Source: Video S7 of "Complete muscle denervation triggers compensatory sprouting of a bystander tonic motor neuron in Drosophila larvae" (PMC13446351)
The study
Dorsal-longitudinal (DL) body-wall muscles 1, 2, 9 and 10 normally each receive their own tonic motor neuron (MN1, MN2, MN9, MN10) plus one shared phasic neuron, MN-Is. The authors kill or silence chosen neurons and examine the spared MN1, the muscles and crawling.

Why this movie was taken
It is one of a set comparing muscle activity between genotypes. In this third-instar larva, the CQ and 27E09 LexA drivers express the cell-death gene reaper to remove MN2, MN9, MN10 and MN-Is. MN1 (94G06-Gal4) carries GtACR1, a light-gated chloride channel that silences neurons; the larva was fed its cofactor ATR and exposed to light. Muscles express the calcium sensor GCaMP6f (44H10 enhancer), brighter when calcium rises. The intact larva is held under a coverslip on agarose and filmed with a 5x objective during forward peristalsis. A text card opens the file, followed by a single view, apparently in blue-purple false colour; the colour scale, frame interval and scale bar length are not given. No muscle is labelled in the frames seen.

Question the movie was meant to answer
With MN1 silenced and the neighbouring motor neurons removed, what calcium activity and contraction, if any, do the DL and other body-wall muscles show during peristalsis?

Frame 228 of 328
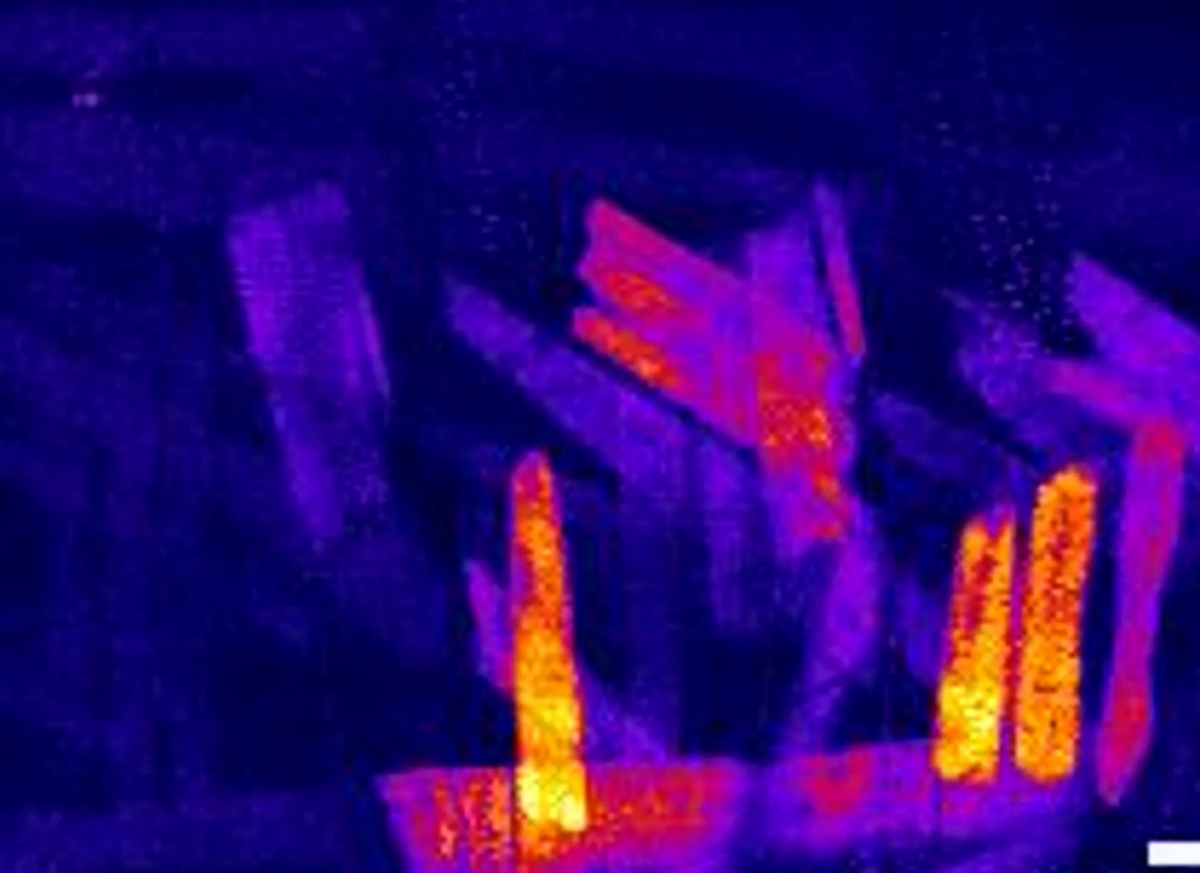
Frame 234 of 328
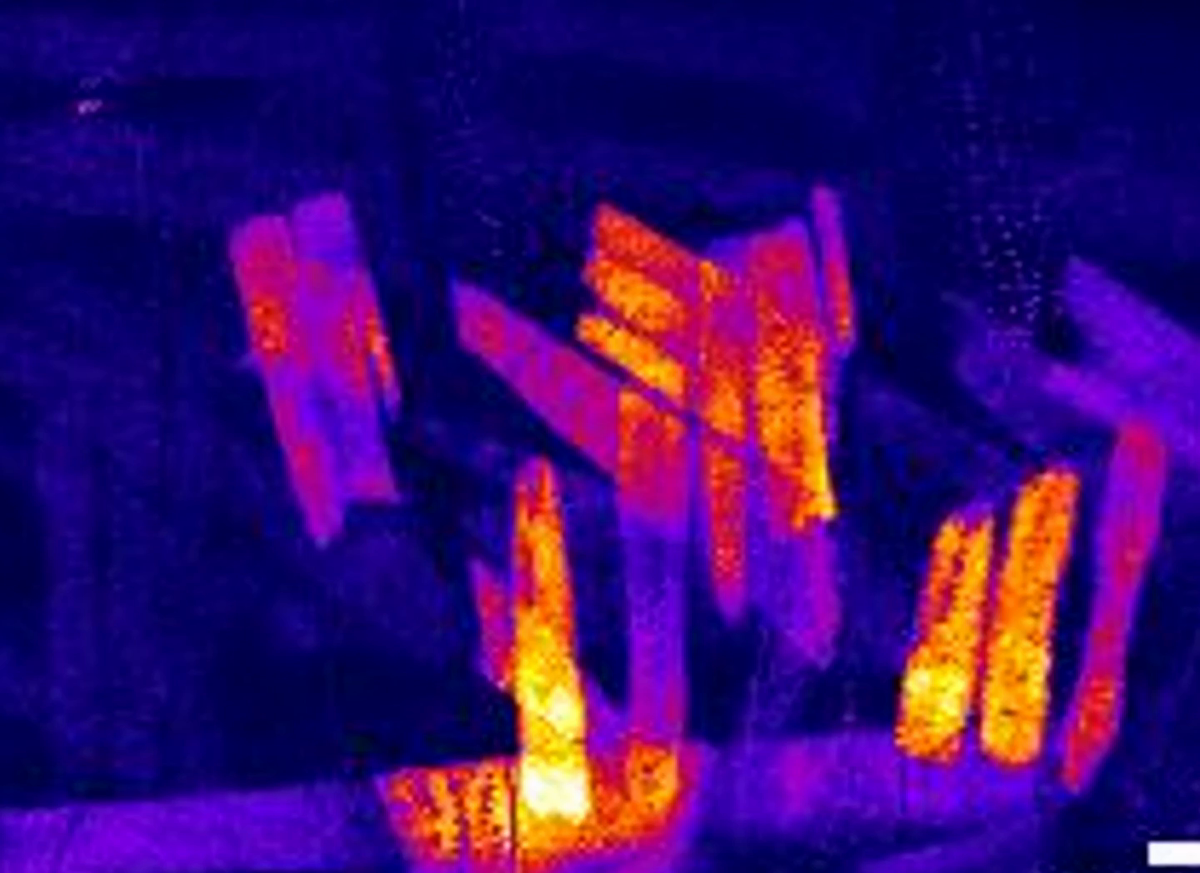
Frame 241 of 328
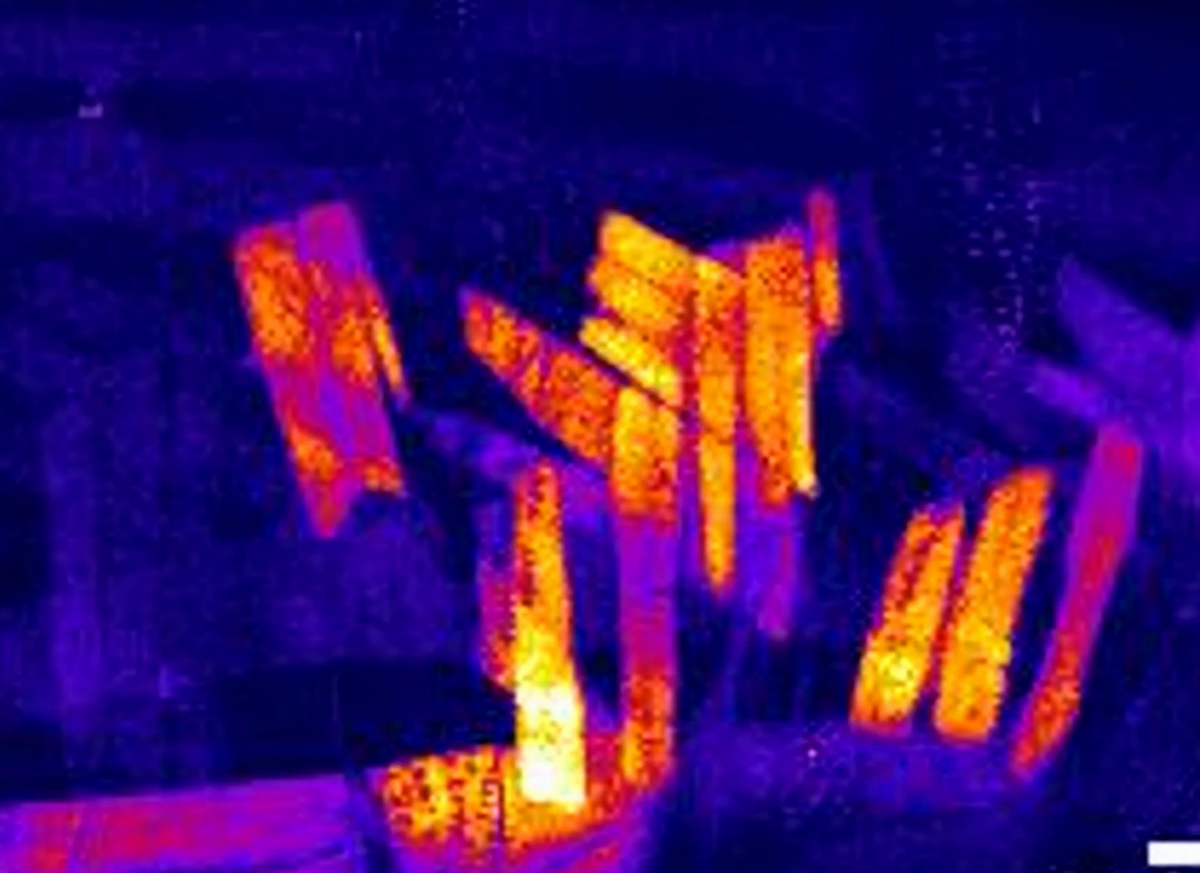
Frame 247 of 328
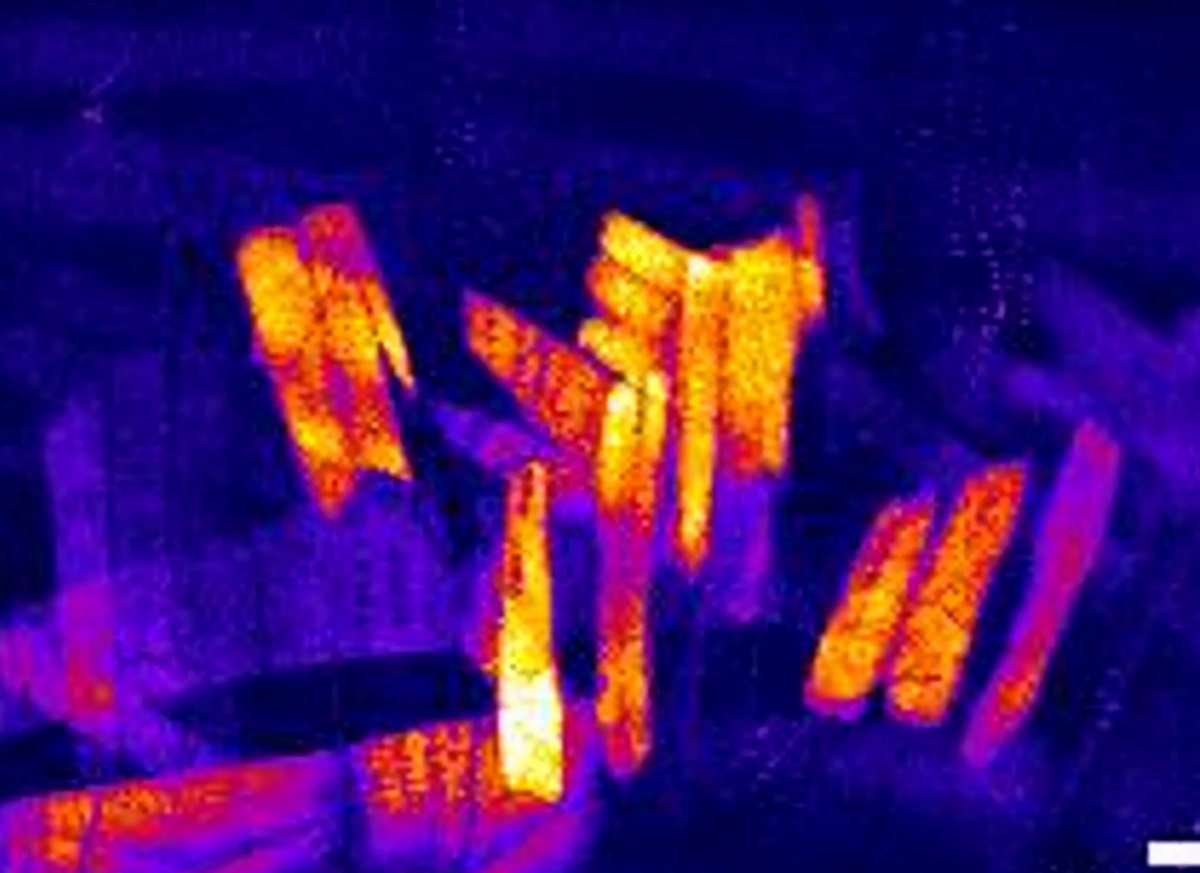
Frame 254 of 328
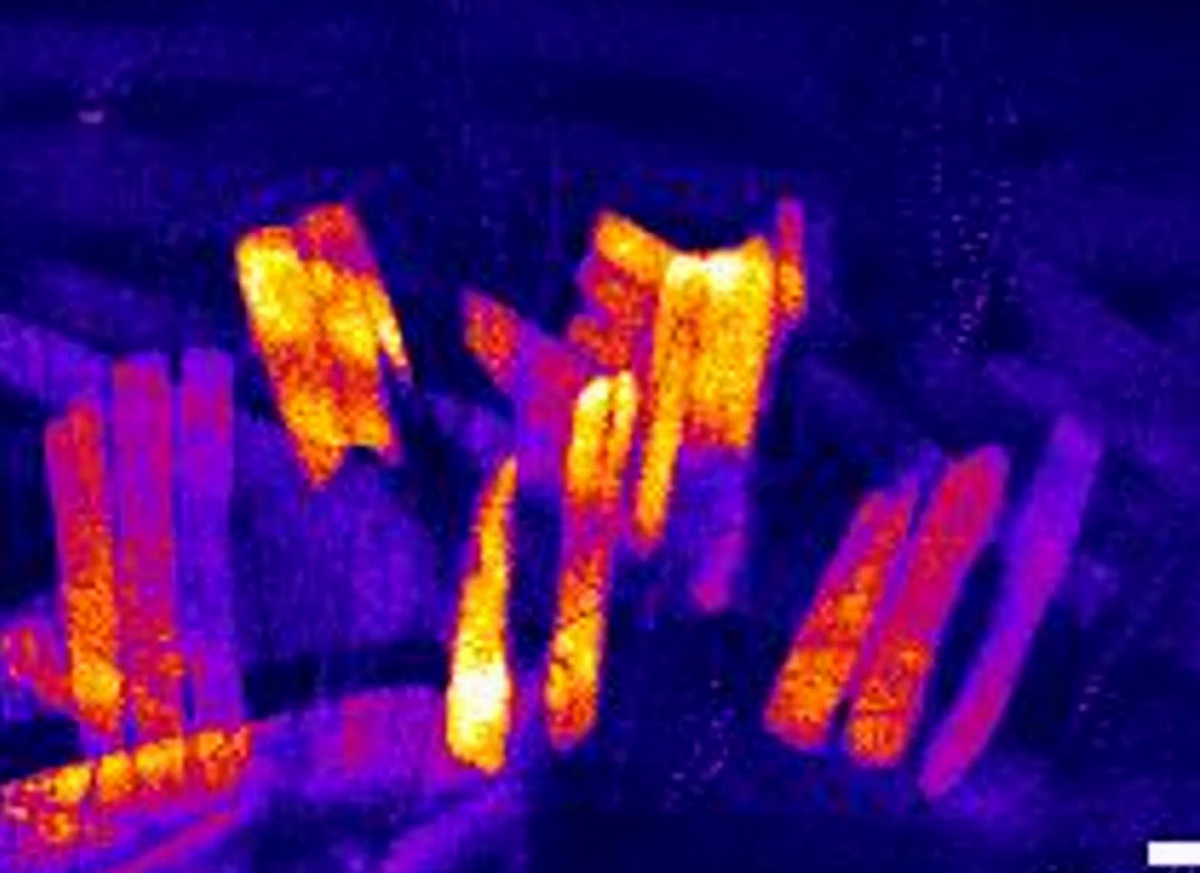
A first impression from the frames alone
Tilting of the transverse fibres reveals dorsoventral shear: the ventral wall shortens strongly while the DL side hardly does. Seen: uprights start nearly vertical, then lean segment by segment as their ventral ends swing forward and their dorsal ends move much less, and they return toward vertical on relaxation. The notes put ventral longitudinal shortening at about two-fifths and dorsal border approach at about a tenth. Inference: the uprights act as a mechanical gauge of unequal shortening, and the missing DL force may be what lets the ventral wall shear past the dorsal wall. This would be a whole-segment consequence of DL inactivity visible without any DL calcium. Coverslip contact or normal peristalsis could produce some of the same tilt.

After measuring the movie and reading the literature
Belly wall shortens past an inactive back
In one fly larva with disconnected back muscles, the belly side of a segment shortened by almost half and the back by about a tenth while the upright side muscles leaned over, but similar leaning in a larva with working back muscles means the lean does not reveal the cause.

The test that the claim most needed came out against half of it: fibre tilt does not separate larvae with silent dorsal-longitudinal (DL) muscles from larvae with active ones. The other needed tests, replicate larvae and free-crawl bending, could not be run.

In Video S7 the lean is real. The right bundle of upright lateral transverse (LT) fibres swings from about +2 to +24 degrees and the middle bundle from -2 to +22, ventral ends forward, and nine shifted windows agree. The third segment was seen leaning but not measured. The one fully visible segment shortens by 10% dorsally and 46% ventrally, and body edges do not rotate with the fibres, so the lateral wall is skewed. The fibres already lean about 6 degrees before the wave, their dorsal ends also move forward, and recovery is partial.

Across five companion movies, one larva each, the shortening mismatch follows DL state. Dorsal against ventral shortening is 6/46% with all DL neurons ablated (noisy edge), 11/32% with all silenced and 7/22% for the silent row when only muscle 1 works; with S7 that is 4 of 4. With DL active it is 34/39% in the control and 20/19% in the reinnervated larva, so no strong mismatch in 2 of 2. Two cautions apply: the control's upper DL row tracked at 19-28% although it looks nearer 38% by eye, and the reinnervated larva shows no true ventral wall.

Tilt behaves otherwise. Silent larvae swing 22 and 24 (S7), 14 and 8 (S2), 16 and 0 (S3); S4 swings 8 and 6. The control swings about 6 and 4, as the reader predicted, but the reinnervated larva, with all DL muscles active, swings 14, 12 and 18. The ranges overlap. View angle, ventral strength and normal timing are plausible contributors, none tested.

So what is seen is unequal shortening and tilt in one larva, with the inequality repeated in three others. That missing DL force causes it is inferred, about 55%. That the fibres gauge it is not supported.

The source paper already plots the dorsal half: Figure 4Bii gives about 0.42 in control and 0.14 in this genotype, and its text says ventral and lateral muscles still contract. It is the nearest known result. Dorsal ablation weakening force is also known, and asymmetric activation bends rolling larvae. What remains is the dorsal-to-ventral ratio, a modest mechanical corollary from single movies.

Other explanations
1. Ordinary peristalsis with ventral-first timing gives most of the tilt (35%). For: S5 swings 12-18 and S1 about 4-6 degrees the same way. Against: S7's 22-24 exceed every companion bundle measured, and timing alone does not limit dorsal shortening to 10%.
2. View angle, mounting or coverslip drag (35% as a contributor). For: all larvae were pressed under a coverslip on agarose; S5 is viewed more dorsally. Against: S1, same mounting, shows smaller tilt and a smaller mismatch. No uncovered larva to test.
3. Strength of the ventral contraction, not dorsal weakness, sets tilt (25% as a contributor). For: S4, ventral shortening 22%, swings 6-8; S7, 46%, swings 22-24. Against: S2, 46%, swings 8-14; S3, 32%, gives 0 and 16.
4. In-plane body rotation (under 5%): excluded in S7 by edge angles; not tested in S2-S5.
5. Tracking or display artefact (under 5% for S7): synthetic test and nine-window check passed.
6. LT contraction itself tilts the fibres (10%). Against: right-bundle lean holds at 21-23 degrees from 247 to 267 while its calcium falls.

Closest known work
Nearest: PMC13446351 (source, opened). Same: dorsal contraction loss quantified in the same genotypes, ventral and lateral activity stated intact. Left as new: the dorsal-to-ventral shortening ratio in single movies, and that LT tilt does not follow DL state.
PMC7424871 (opened, passages): ablating dorsal MN-Is or MN1-Ib lowers nerve-evoked force in dissected larvae (MN1-Ib loss 25% at 150 Hz); no intact-segment shape.
PMC13615696 (opened, passages): in rolling, asymmetric circumferential activation bends the body, C-bends usually starting ventrally; other behaviour, no denervation.
PMC10409504 (opened, passages): side-view LT2 and VL4 length in crawling; no LT angle in the passages found.
PMC11265794 (opened, passages): ground forces and ventral sliding; no dorsoventral shear in the passages found.

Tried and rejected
Template tracking of the dorsal dark gap and muscle 10 drifted before any movement and was not used. S1 upper DL row: forward tracking 19%, backward 28% (y150-210) and 19-21% (y230-300, left edge lost); border tracking fails because the segment in front lights up, so the row is reported as uncertain. S2 upper row (38%) follows a gap and not a border. S1 right at frame 224 (-16, range -22 to -10, coherence 0.42) would give a 14-degree swing; it is not used because windows disagree, but it would narrow the gap to S7. S5 right at 238 is also unstable (2 to 26), so its 12 is weak. Low-coherence baselines in S2 middle and S3 middle make their pre-wave angles unusable. Rigid rotation was tested and rejected for S7. Six searches found no report of LT tilt or dorsoventral shear in crawling.

